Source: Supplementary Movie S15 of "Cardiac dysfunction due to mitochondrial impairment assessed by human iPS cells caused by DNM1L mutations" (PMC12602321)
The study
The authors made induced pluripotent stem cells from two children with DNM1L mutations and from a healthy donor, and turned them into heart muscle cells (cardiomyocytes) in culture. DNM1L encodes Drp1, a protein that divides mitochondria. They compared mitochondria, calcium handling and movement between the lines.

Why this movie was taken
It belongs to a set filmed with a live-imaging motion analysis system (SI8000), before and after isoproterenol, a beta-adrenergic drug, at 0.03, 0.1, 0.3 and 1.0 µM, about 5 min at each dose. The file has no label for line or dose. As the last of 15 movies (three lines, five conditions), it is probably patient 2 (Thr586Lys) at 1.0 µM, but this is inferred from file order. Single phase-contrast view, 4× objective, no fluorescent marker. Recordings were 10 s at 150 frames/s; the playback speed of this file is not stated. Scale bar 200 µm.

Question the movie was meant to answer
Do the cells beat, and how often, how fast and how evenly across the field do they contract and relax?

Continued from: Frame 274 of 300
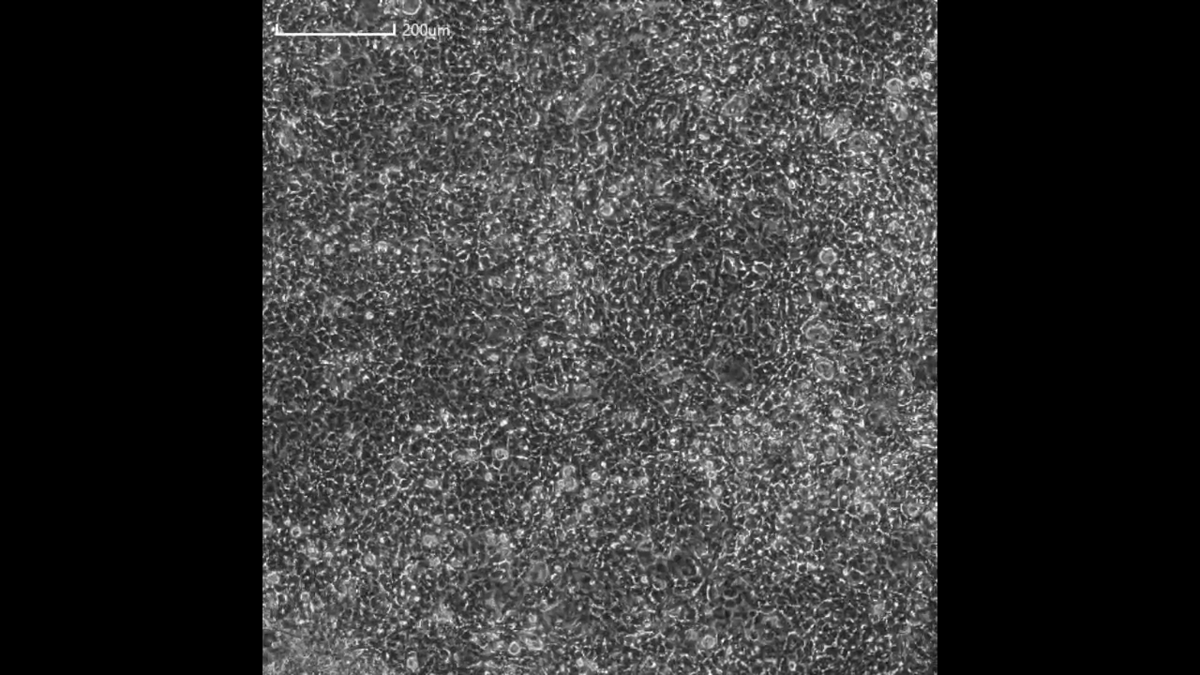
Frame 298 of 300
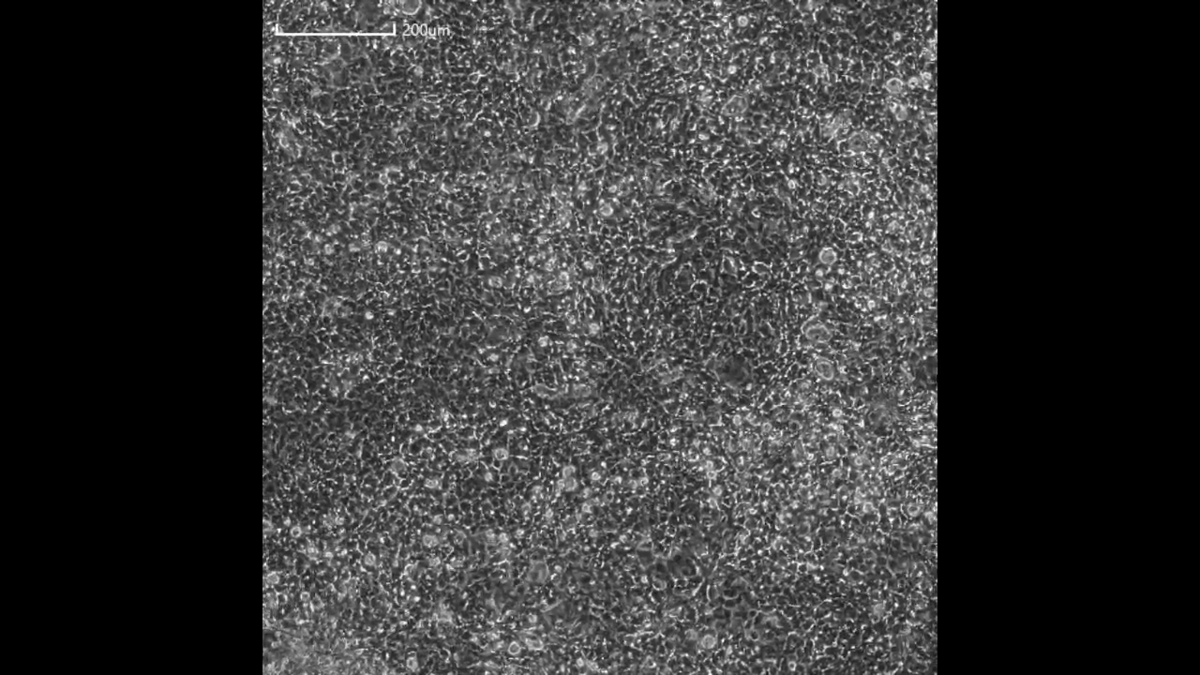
The cardiomyocytes contract once more, at frame 288, the thirteenth onset in the file, and at frame 298 they are still relaxing, some 0.2 µm from rest. The softer borders in the middle of the sheet therefore belong to a sheet that is still settling, though compression also softens fine texture.

The beat is like those before it: it involves the whole field, displaces it by about 0.65 µm typically, and arrives 23 frames after the previous one. From the first onset to this one the twelve intervals average 22.7 frames, about 80 beats/min if the file spans 10 s. Pacemaker firing, spread of excitation and calcium release have thus kept pace without a visible failure.

Displacement has stayed within a few percent from beat to beat, so there is neither fatigue nor progressive strengthening over these seconds. How much force the cells develop is not shown, because the dish and opposing neighbours absorb most of the pull. Traction force or calcium recording would be needed to tell weak myofilaments or small calcium transients from a stiff, balanced sheet.

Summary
The cardiomyocytes beat regularly, with small movements, across the whole field. Thirteen contractions start at frames 16, 38, 61, 84 and so on to 288, and the file probably opens in the relaxation of an earlier one. In each beat the sheet moves typically about 0.65 µm from rest, within one or two frames, stays displaced for about 8 or 9 frames, then settles. Frame 16 is an onset and frame 18 is near peak. Frames 24, 69, 115, 163, 229, 274 and 298 all fall in relaxation.

In such sheets an action potential spreads through gap junctions, calcium release lets myosin pull, and calcium clearance restores rest length. The sheet returned close to the same rest position after every beat, with no detachment or growing contracture.

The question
Largely answered. The rate is about 80 beats/min if 300 frames span the 10 s recording; native speed would imply about 400, which is implausible. Intervals are 22 or 23 frames, so the rhythm is steady. The largest region-by-region step is about 0.55 µm per frame in contraction and 0.38 in relaxation, roughly 17 and 11 µm/s on the 10 s scale. These are lower limits, because the frames are sparse and compressed; the first beat is partly frozen by compression and cannot be timed.

Contraction is field-wide but uneven: most regions peak between about 0.5 and 1.6 µm. About three quarters reach half of their peak within a frame of onset, others up to several frames later.

Movies S11 and S14 show overlapping fields of the same dish. If file order is dose order, S11 is before the drug, with long intervals near 100 frames (about 18 beats/min, one shorter), and S14 is 0.3 µM, about 71 beats/min. The rate then rises with isoproterenol, while typical displacement falls from about 1.0 to 0.65 µm. In S1 and S5, by order the donor line before drug and at 1.0 µM, rates are about 49 and 120 beats/min and displacement about 2.9 and 2.0 µm. This sheet therefore moves less than the donor one, but these are single recordings, and Drp1 is not shown to be the cause.

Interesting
1. Two patterns of pull in each beat. The arrangement of displacements a few frames after onset is replaced by another, and about a third of regions reverse direction. I am fairly certain of this, since it repeats from beat to beat. Sheets on rigid dishes show such multiphasic motion despite identical action potentials (PMC9299844), so mechanical differences between coupled cells are the likely cause. Growing this line on soft gel with voltage imaging would test it.

2. Steady rhythm. None of the 13 beats is skipped or premature, suggesting a stable pacemaker and reliable conduction, whereas the slow S11 recording has intervals of 55, 100 and 101 frames. Ten seconds is short. Longer multielectrode recordings, with If block by ivabradine, would test stability and its source.

3. Faster beating without a clearly shorter beat. The sheet stays above half of its peak displacement for 8 or 9 frames here and about 9 in S11, about 0.3 s, although isoproterenol normally speeds relaxation. Sheets with much multiphasic motion respond less to relaxation-promoting drugs (PMC9299844), so this may be mechanical rather than slow calcium clearance. At this frame spacing a modest change would be missed. Calcium imaging with the raw 150 frames/s data, paced and compared with the donor line, would separate these.

